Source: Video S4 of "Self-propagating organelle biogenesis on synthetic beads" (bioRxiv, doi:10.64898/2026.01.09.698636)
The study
The authors inject 1 µm synthetic beads, coated with nanobodies that capture a chosen tagged centrosome protein, into living early Drosophila embryos. In these embryos nuclei and centrosomes go through rapid, near-synchronous cycles in a shared cytoplasm.

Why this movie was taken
It follows beads with anti-GFP nanobody in an embryo expressing Sas-6-GFP and Ana2-GFP (both green; centriole assembly proteins, also captured by the beads) and Jupiter-mCherry (magenta; microtubules). Single panel, live spinning-disk confocal, probably maximum projections of z-stacks. The printed clock (min:s) runs from 00:00, about 20-30 min after injection, to 20:00; 41 frames, so about 30 s apart (inferred). Scale bar 5 µm. The black asterisk marks one bead and white arrowheads an endogenous centrosome followed for comparison; mitotic spindles of the embryo are also in view. Cyan and yellow marks are added by the authors to point out other objects of interest.

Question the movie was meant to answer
What, if anything, happens at and around the beads as the embryo cycles, and how does it compare with the embryo's own centrosomes?

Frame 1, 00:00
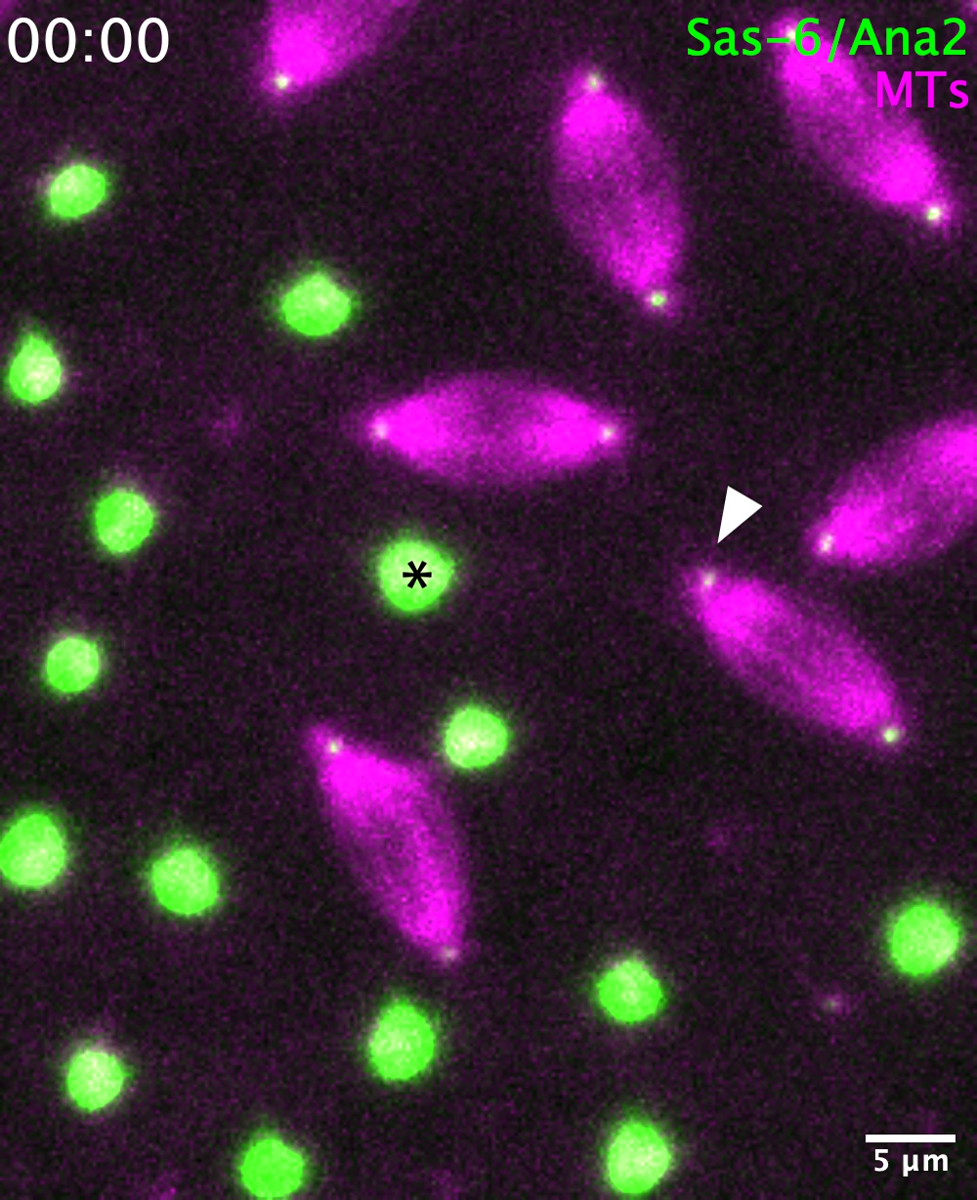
This is a syncytial Drosophila embryo, where nuclei divide almost in step in a shared cytoplasm, driven by a common Cdk/cyclin oscillator. Each spindle pole normally holds centrioles. Sas-6 and Ana2 build the cartwheel that templates a new centriole, and in fly embryos mature centrioles recruit pericentriolar material (Spd-2, Cnn, γ-tubulin complexes) that nucleates microtubules. The beads separate these steps by concentrating Sas-6-GFP and Ana2-GFP on an artificial surface. That tests whether a dense pool of assembly factors can do anything centriole-like, such as organise microtubules or give rise to centrioles, and whether it follows the cell cycle.

The embryo is now in mitosis. Jupiter-mCherry marks bipolar spindles about 13 µm from pole to pole, all at a similar stage, with a small Sas-6/Ana2 focus at each visible pole, including the arrowed one. Microtubules are densest near the poles and sparse at the equator, which suggests late metaphase or early anaphase, though chromosomes are unlabelled.

The beads have already captured far more GFP than a centrosome holds; their apparent 4 µm width is probably glare, perhaps with some clumping. Yet none has a clear aster, including the asterisked bead and those beside spindles. Pale bead centres and faint rims could reflect a little Jupiter or bleed-through. So capture alone has not produced strong microtubule organisation at this stage.

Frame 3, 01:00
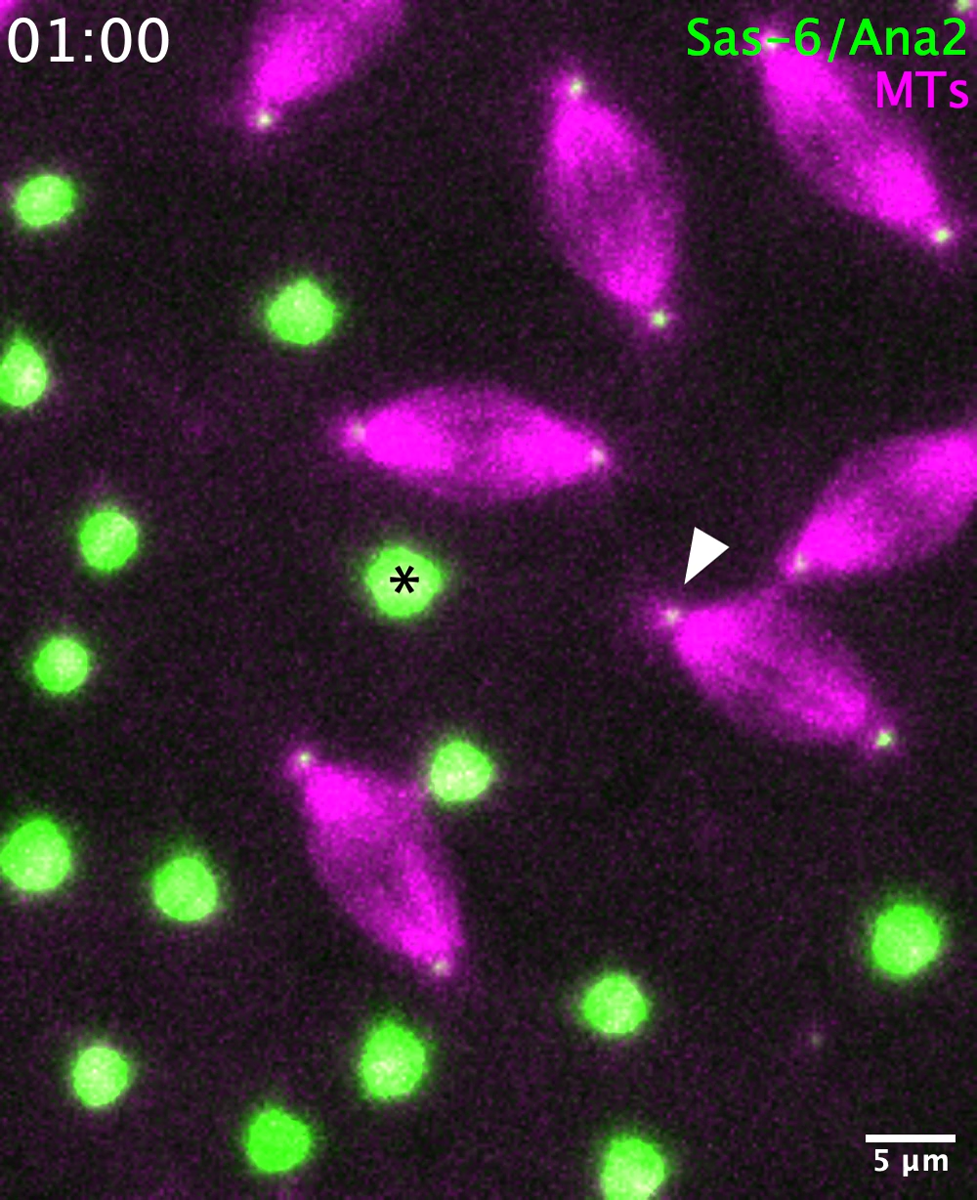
The embryo's spindles are lengthening slightly and together, as expected if the shared oscillator is taking them through early anaphase. Pole-to-pole distance rises from about 13 to nearly 14 µm in the spindles that lie fully in view. Several centrosomes, including the arrowed one, now sit a little outside the dense half-spindle, with a faint Jupiter haze beyond them that is probably short astral microtubules. Falling Cdk1 activity and sliding of midzone microtubules would explain this. A late-metaphase adjustment or tilt is still possible, because chromosomes are unlabelled and no telophase midzone has formed.

The beads do not follow: the asterisked bead and most others keep their Sas-6/Ana2 coat without gaining an aster. The one exception to watch is the bead next to the lower spindle, where the spindle's shoulder now reaches its edge. This could be spindle microtubules touching the bead, weak nucleation at its surface, or simply overlap in projection. No new centriole-like focus has left a bead.

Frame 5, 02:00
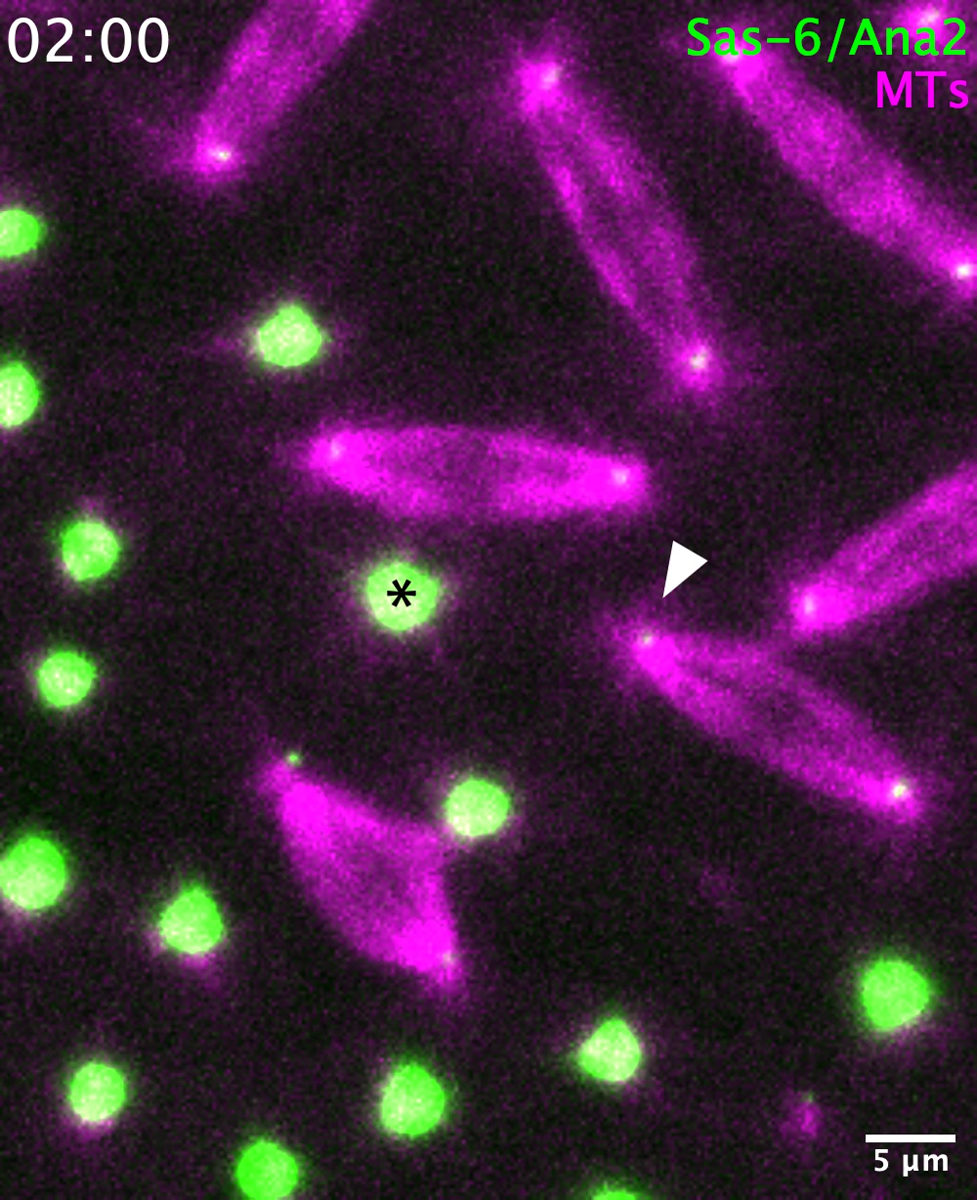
Most spindles have now entered anaphase abruptly. They held near 13-14 µm until about 01:30, then stretched to roughly 16-18 µm by 02:00 and narrowed, with Jupiter-marked microtubules running along their sides. This suggests the shared drop in Cdk1 activity has triggered midzone sliding (anaphase B), so the slight lengthening at 01:00 was probably late metaphase. Jupiter is also denser around many centrosomes, consistent with growing astral microtubules.

The spindle beside the bead is the exception. It stays broad and about 14 µm long, with a third corner drawn to the bead, and its upper Sas-6/Ana2 focus sits off the microtubule mass. The bead may be holding or nucleating microtubules like an extra pole, perhaps delaying anaphase, but this could also be mechanical snagging.

Several beads begin to gather microtubules at the same moment. Around the asterisked bead, Jupiter just outside the coat doubles within 30 s to about three times its starting level, and the upper-left bead gains a similar halo with short tufts. The signal rises on all sides, so drift between channels is a poor explanation; on other beads, with only faint caps, drift remains possible. The haloes are still much weaker than the dense cores at the centrosomes.

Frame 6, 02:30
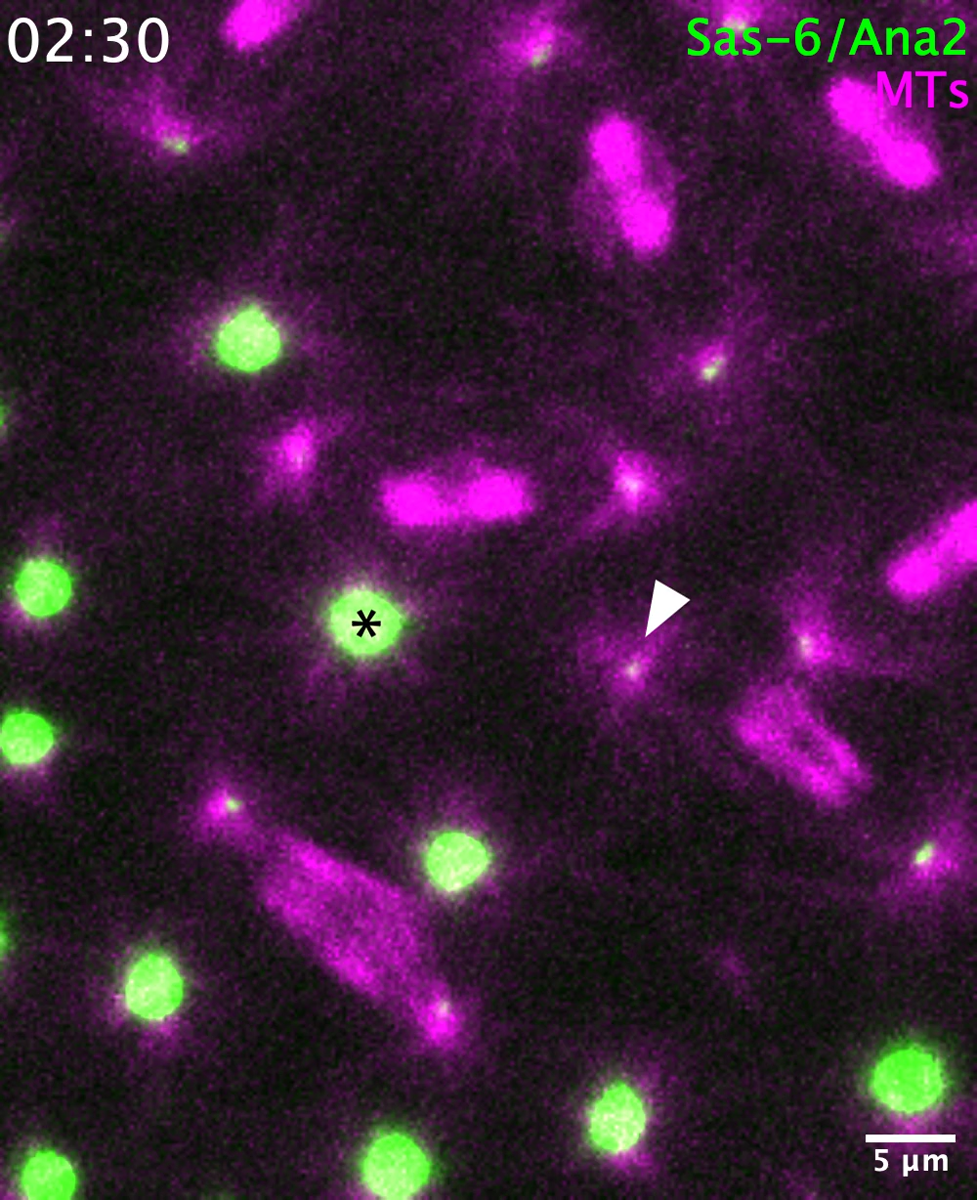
Most spindles have moved from anaphase B into telophase within 30 s. Their lateral microtubules have gone, leaving compact paired Jupiter bars, the central spindle, with a thin gap that is probably the antiparallel overlap. The centrosomes, now about 19-20 µm apart, have separated from these remnants and carry their own small asters. Falling Cdk1 activity probably drives this dismantling while sparing astral and midzone microtubules.

The arrowed centrosome's spindle lags, with a hollow midzone. The spindle beside the bead is only now elongating (about 16-17 µm), and its third corner has retracted. The bead was therefore not a lasting third pole. The graded lag could be a mitotic wave crossing the embryo rather than a bead-imposed delay.

The beads organise microtubules as the centrosomal asters spread. Almost every bead in view now has a Jupiter halo two or more times stronger than at the start, and around the asterisked bead it reaches further out, with faint radiating wisps. Because so many beads change within a minute of anaphase, including ones far from any spindle, this is probably a cell-cycle response of the coat rather than microtubules borrowed from neighbouring spindles.

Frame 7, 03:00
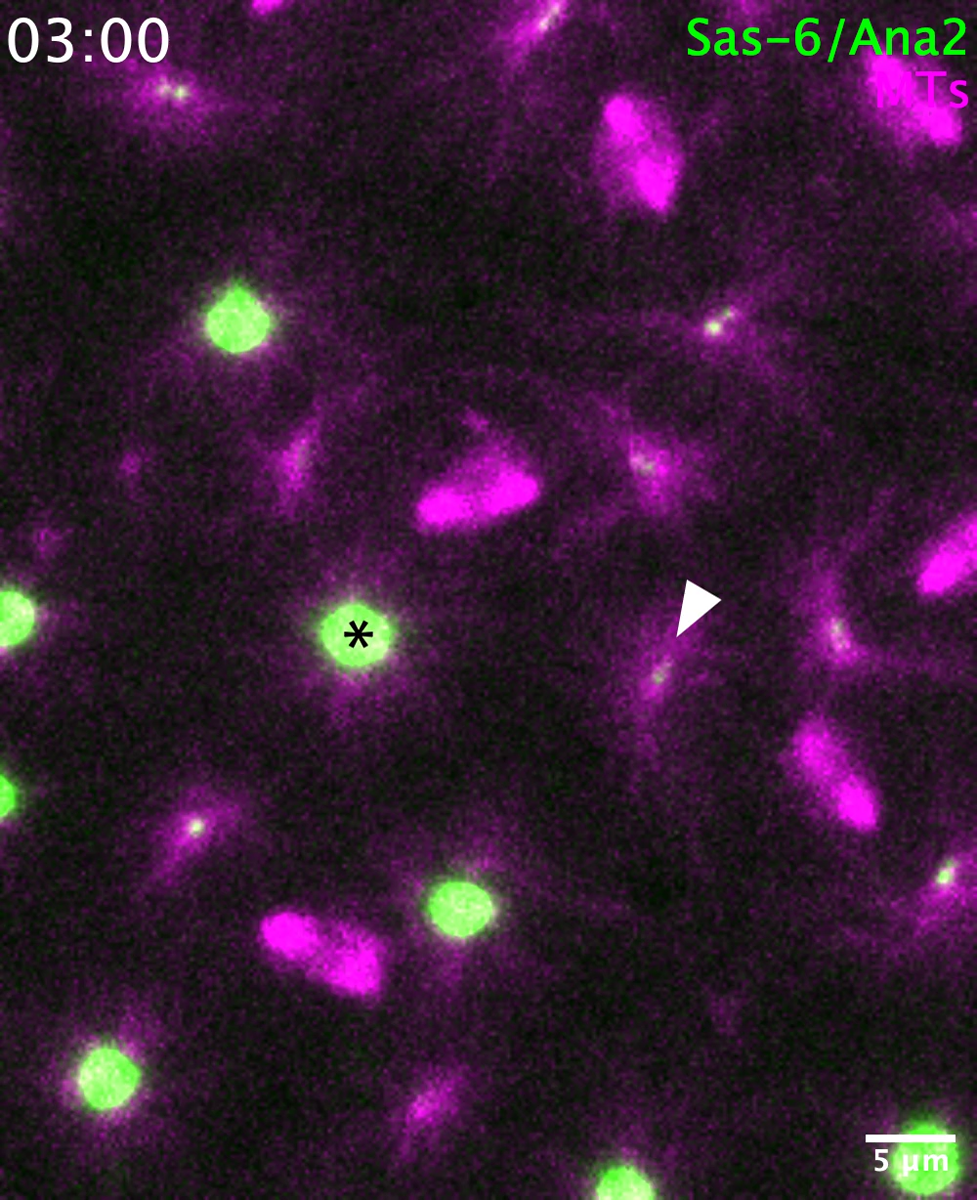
The two lagging spindles have now caught up in telophase. The one beside the bead changed within 30 s from a broad, pole-attached spindle to a compact pair of central-spindle bars, as its centrosomes moved from about 16 to 20 µm apart. Contact with the bead therefore delayed mitosis only briefly, if at all.

At several endogenous centrosomes, the Sas-6/Ana2 focus has resolved into two dots roughly 1 µm apart. This is probably the mother and daughter centrioles disengaging and separating as Cdk1 activity falls, the step that licenses each for the next duplication. Their asters have also stretched, perhaps as the two centrioles begin organising separate arrays.

The beads' microtubule haloes persist. The asterisked bead keeps faint radiating wisps, and the bead by the former spindle has them on more than one side although that spindle has condensed, favouring weak bead-based organisation over leftover spindle contact. Beads and centrosomes are spreading apart, probably carried by cytoplasmic flow. No separate Sas-6/Ana2 focus has appeared around a bead.

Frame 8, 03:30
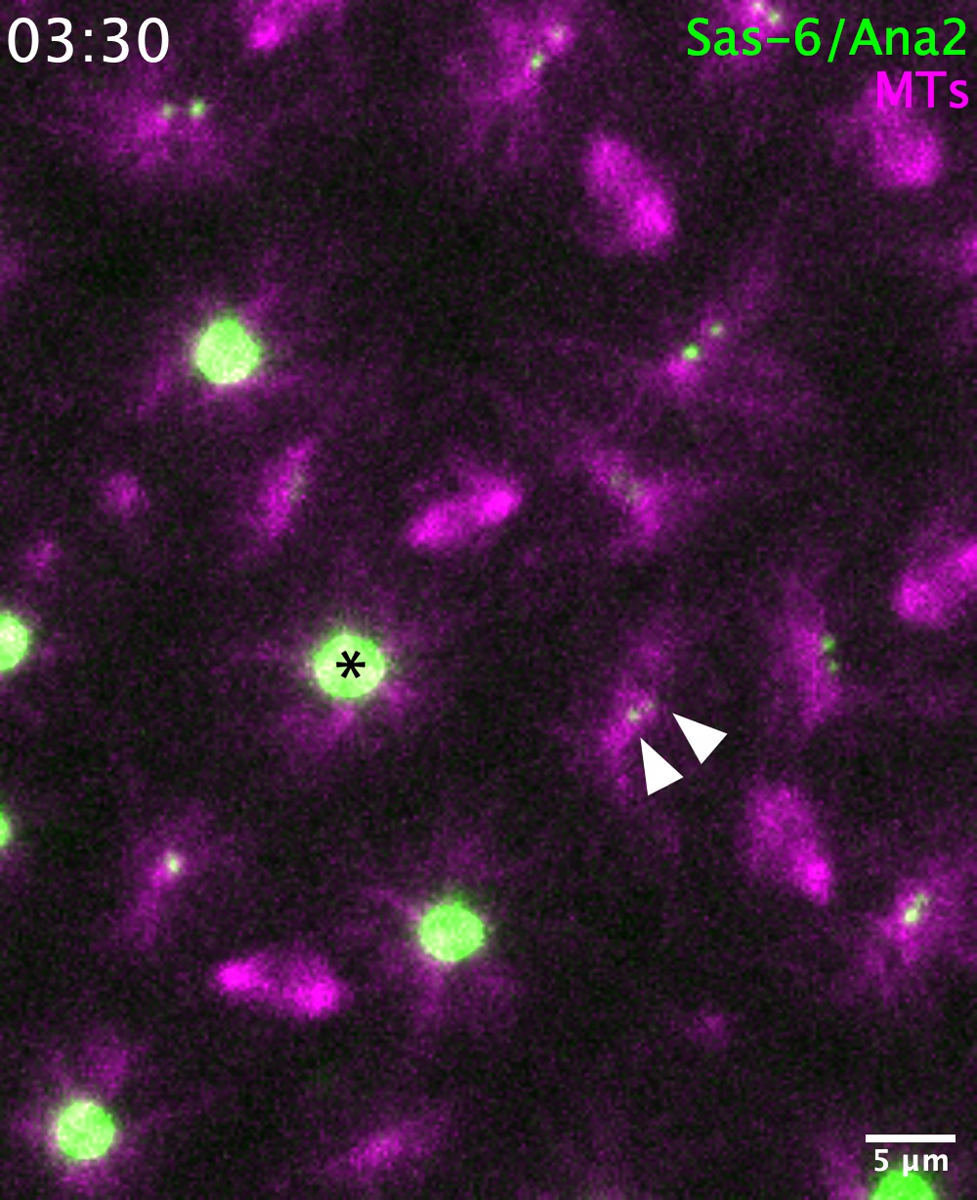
The centriole pairs move further apart as the embryo leaves telophase. At two centrosomes near the top, the Sas-6/Ana2 dots go from about 1 µm to nearly 2 µm apart. The arrowed centrosome has also resolved into two, about 1 µm apart. Others, including the one at lower left, still look single or barely split, so separation is not perfectly synchronous, although tilt could hide some pairs. Motors acting on overlapping astral microtubules probably push each pair apart, toward two centrosomes per daughter nucleus. Jupiter is denser beside one dot in some pairs, perhaps because mother and daughter do not yet hold equal pericentriolar material.

The central spindles are dimmer and looser, consistent with disassembly as Cdk1 activity stays low.

The beads' haloes have sharpened into distinct tufts, several around the asterisked bead and on opposite sides of the bead at upper left. With no spindle touching these beads, this strengthens the case for true bead-organised asters. Unlike the centrosomes, no bead splits or sheds a focus.

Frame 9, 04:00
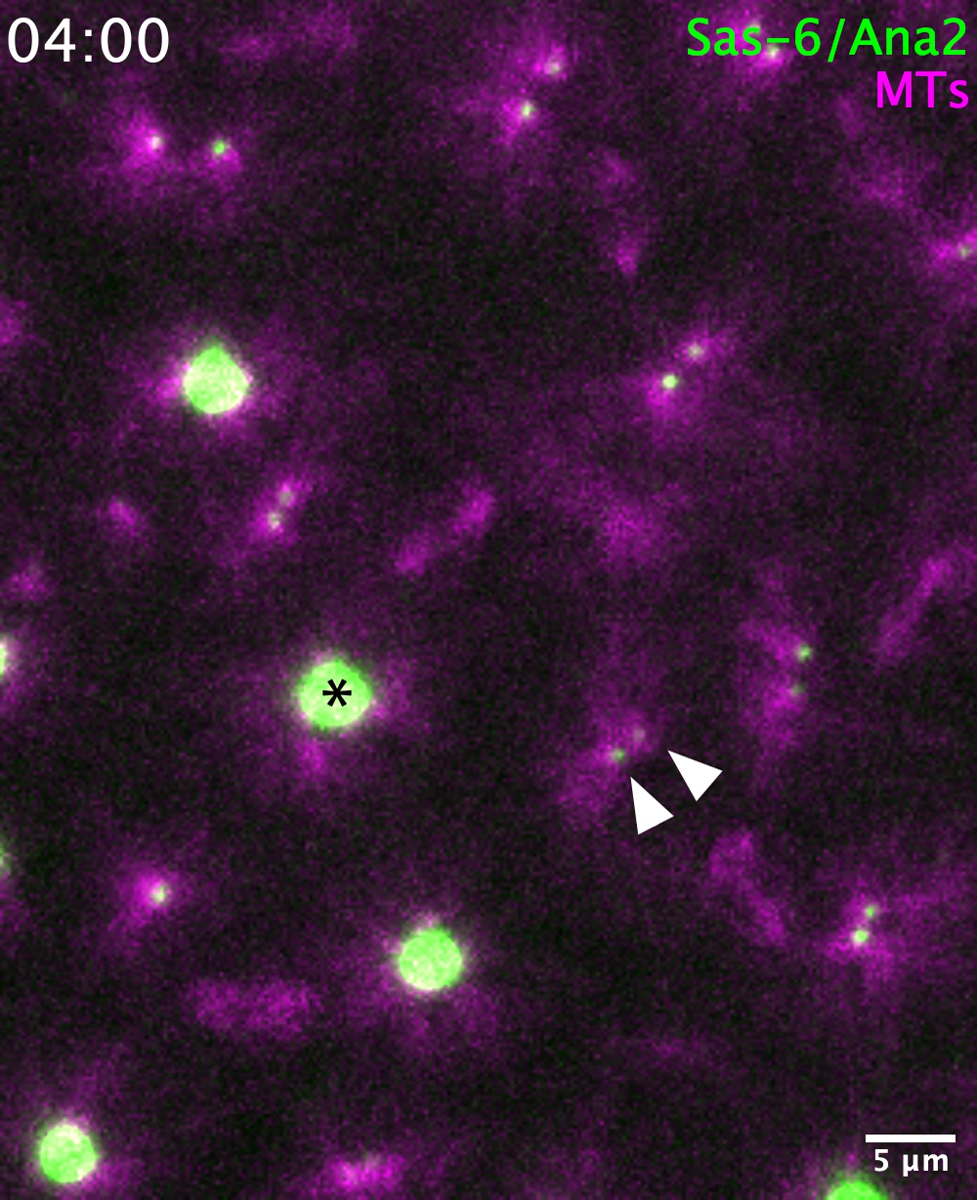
The embryo is leaving telophase for the next interphase, and its centrosomes have almost all become pairs of separate microtubule organisers. The pair at upper left has jumped from about 1.7 to 3.6 µm apart and the arrowed pair from about 0.9 to 1.5 µm, while the lower-left centrosome still looks single. Each Sas-6/Ana2 dot in the widest pairs now sits in its own compact Jupiter focus, so both centrioles probably hold some pericentriolar material, though often unequally. The central spindles have faded to thin remnants.

The beads keep their microtubules but rearrange them. Jupiter around the asterisked and lower beads stays near its 03:30 level, and around the upper-left bead it rises, while the fine radiating tufts give way to compact patches at the bead's edge, including one stub below the asterisked bead. Microtubule organisation may therefore be concentrating at a few sites on each coat, rather than fading. The upper-left bead's GFP outline has a slight point, which may be only blur or drift; no separate focus has left it.

